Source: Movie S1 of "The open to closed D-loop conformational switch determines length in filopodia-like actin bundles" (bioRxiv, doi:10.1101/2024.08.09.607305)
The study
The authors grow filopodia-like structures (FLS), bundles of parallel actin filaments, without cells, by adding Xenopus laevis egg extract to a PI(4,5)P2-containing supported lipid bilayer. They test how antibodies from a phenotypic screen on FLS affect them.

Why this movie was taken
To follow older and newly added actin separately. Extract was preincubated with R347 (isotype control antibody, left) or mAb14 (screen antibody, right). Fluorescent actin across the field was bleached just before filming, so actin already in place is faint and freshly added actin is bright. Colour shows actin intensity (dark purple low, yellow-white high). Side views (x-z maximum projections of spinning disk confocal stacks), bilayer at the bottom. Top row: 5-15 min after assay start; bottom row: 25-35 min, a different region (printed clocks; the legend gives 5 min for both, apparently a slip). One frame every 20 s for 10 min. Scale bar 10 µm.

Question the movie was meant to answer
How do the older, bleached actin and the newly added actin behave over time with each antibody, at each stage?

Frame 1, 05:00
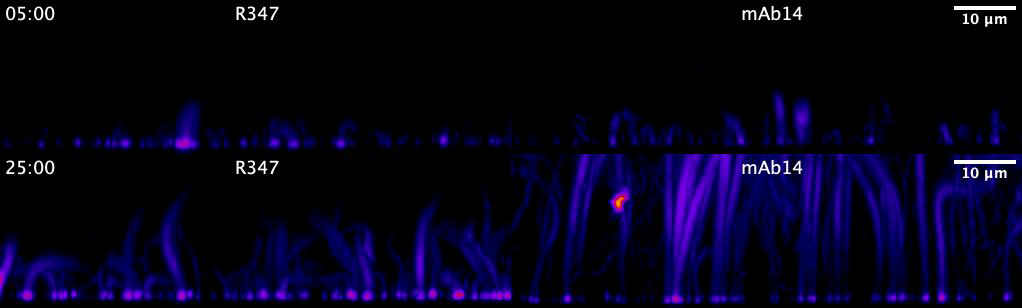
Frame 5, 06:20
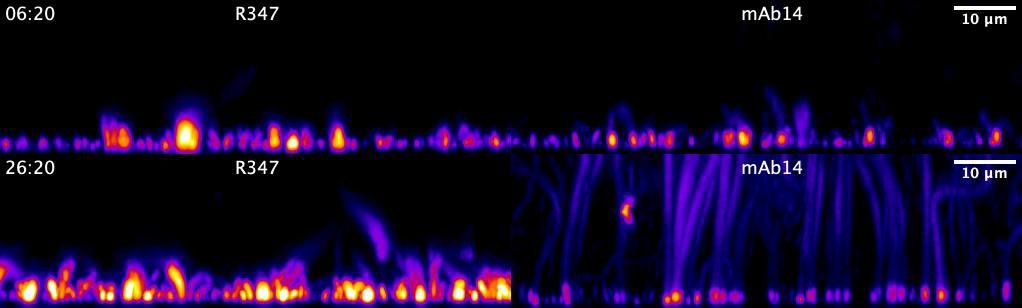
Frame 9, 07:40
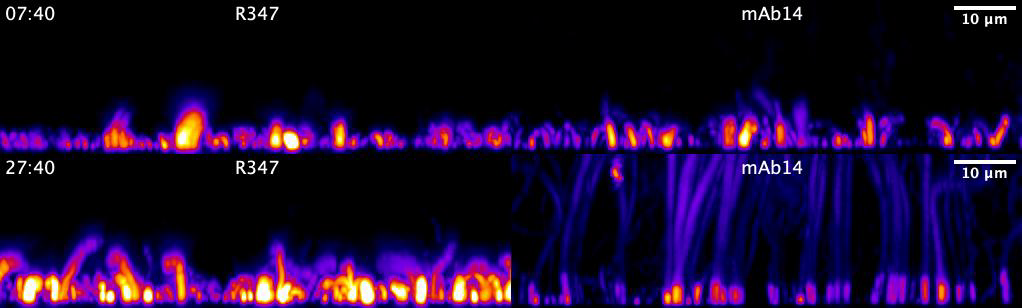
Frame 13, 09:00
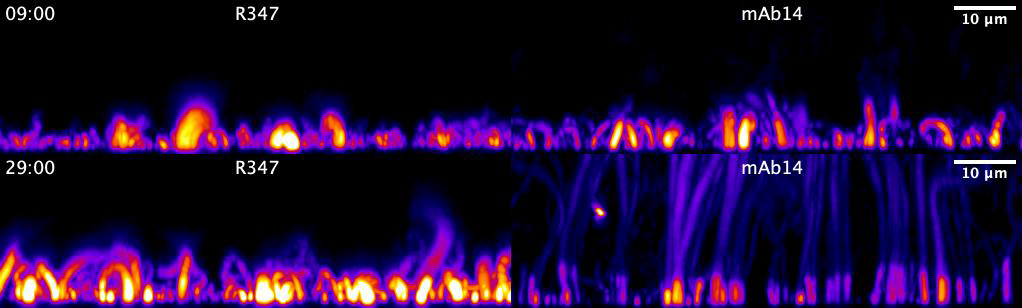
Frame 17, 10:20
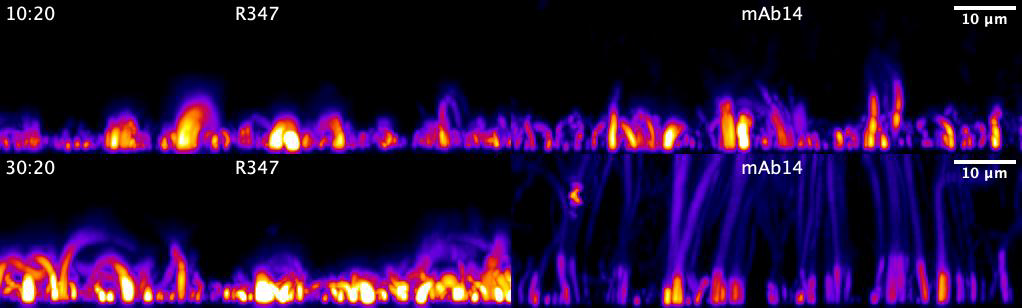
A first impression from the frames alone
New actin accumulates under retained shafts without matching upward movement of landmarks. Seen: basal segments lengthen to about 7-10 µm, while distal landmarks stay nearly in place. The shoulder of one bent shaft rises only about 2 µm as its own fresh segment reaches about 7 µm. Established: with barbed ends at the membrane, insertion should push older actin up. Inference: the shaft may slide along a fixed curved path, the new length may be absorbed by leaning, or new filaments may grow up beside an old core that stays put. The last option would mean the bright segment is a sleeve rather than an insertion, which changes how 'growth beneath old actin' is read.

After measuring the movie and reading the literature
Old actin mostly rises, above the movie's crop
In one field of antibody-treated actin bundles a bent shaft's corner rises much less than the new actin added below it, but four of six landmarks read in the authors' taller images rise about 7-8 µm, so new actin probably pushes old actin up, although the bent shaft itself was not settled.

Filopodia-like bundles grow from a membrane; after bleaching, new actin is bright and old actin faint. The first reader saw bright basal segments lengthen under old mAb14 shafts whose landmarks hardly moved, and asked whether new filaments might grow as a sleeve around a still core.

The deciding test, a mark on old actin followed around the bent shaft's corner, cannot be made from this movie. What follows is therefore about the field first and that shaft second.

On the bent shaft the mismatch is real: the front advances about 5 µm while the shoulder nets 0.9 µm, rising about 2 µm by mid-film and then falling. The shafts also lean and bow.

Across the field the claim does not hold. The movie shows only the lowest 23 µm, but the source figure prints full-height views before bleaching and at 35 min. Of six landmarks read by hand, four (a crossing, an arch, a hooked shaft, the fan's top) sit 7-8 µm higher at the end; the two on the bent shaft rise only 3-4 µm.

Texture of old actin inside the movie is divided. Of seven shafts, one fits movement with the front, one leans that way, one rises by eye, one (the bent shaft) is undecided, one is unusable, and two fit stillness well above noise. Injected still and moving textures were told apart on all five shafts tested. The two still cases lie where several shafts cross, which could produce a fixed pattern, but that was not tested separately and they remain evidence against my reading.

Movie S2 shows that a bend can lag. One mAb6 arch adds 19 µm of fresh actin while its apex rises under 7 µm; its old texture favours movement, though weakly. On two of four other mAb6 stalks a bright old stretch moves up by eye; the other two are unreadable.

The paper draws insertion below old actin and follows old actin upward at 5-15 min (Fig 5A, 5C). An earlier study of the same system places monomer entry at the membrane complex. Neither discusses the lagging shoulder in the passages read.

Seen: a lagging shoulder on one shaft, and rising landmarks in one field. Inferred: insertion at the membrane pushes old actin up, with bends, sway and tilt hiding part of the added length. Untested: which of these absorbs the length on the bent shaft, and whether some side growth occurs on the thick shafts. The finding is ordinary growth seen through a cropped projection, with a small open remainder.

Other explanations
(1) Sleeve: new filaments beside a still old core. About 0.07 as the main mode, 0.15 as a contribution on some shafts. For: shoulder mismatch; 2 of 7 shafts (668/676) with texture near r=0 at c 0.41-0.45 against a noise limit of 0.12-0.14; shaft 942's base brightens. Against: 4 of 6 landmarks rise, including the top of the fan that these two shafts appear to feed; width of 942 similar in fresh and old parts (8-10 px; resolution makes this weak). Still texture on 668/676 may come from crossing shafts or compression rows (inference, not tested separately). (2) Tilt or buckling out of plane as the larger share on the bent shaft: about 0.3, compatible with insertion; needs 3D. (3) Subunit exchange without growth: about 0.02; a front moves from the base and the old part of 942 stays at 30-36 grey levels. (4) Drift, saturation or display: about 0.03; base fixed, no repeated frames.

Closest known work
Nearest opened: PMC11668490 (published version of the source, passages read): same experiment and same reading of fresh actin at the membrane; differs in having no landmark tracking in those passages. PMC7980258 (passages read): states that new monomers enter at the FLS tip complex, citing Lee 2010, with FRAP at tips; differs in having no antibody-retained shafts. Not opened, abstracts only: PMC7147113 (earlier FLS antibody screen); PMC11643313 (stereocilia widening by peripheral filaments, closest analogue of a sleeve). Left as new: only the caution that a bend's height underreports added length in a cropped side projection.

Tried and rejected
First texture alignment used fronts that stalled on some shafts, and gave other values (668: 0.8; 925: 2.3); redone with a tracked front. The arm kymograph was spoiled by the scale-bar label. The S2 arch trace misrouted in three frames and its threshold front jumped to the far limb; front redone in a check. Tip tracker on shaft 1006 unstable after frame 19, not used. Figure files were not available to Python, so Fig 5D distances are hand readings.

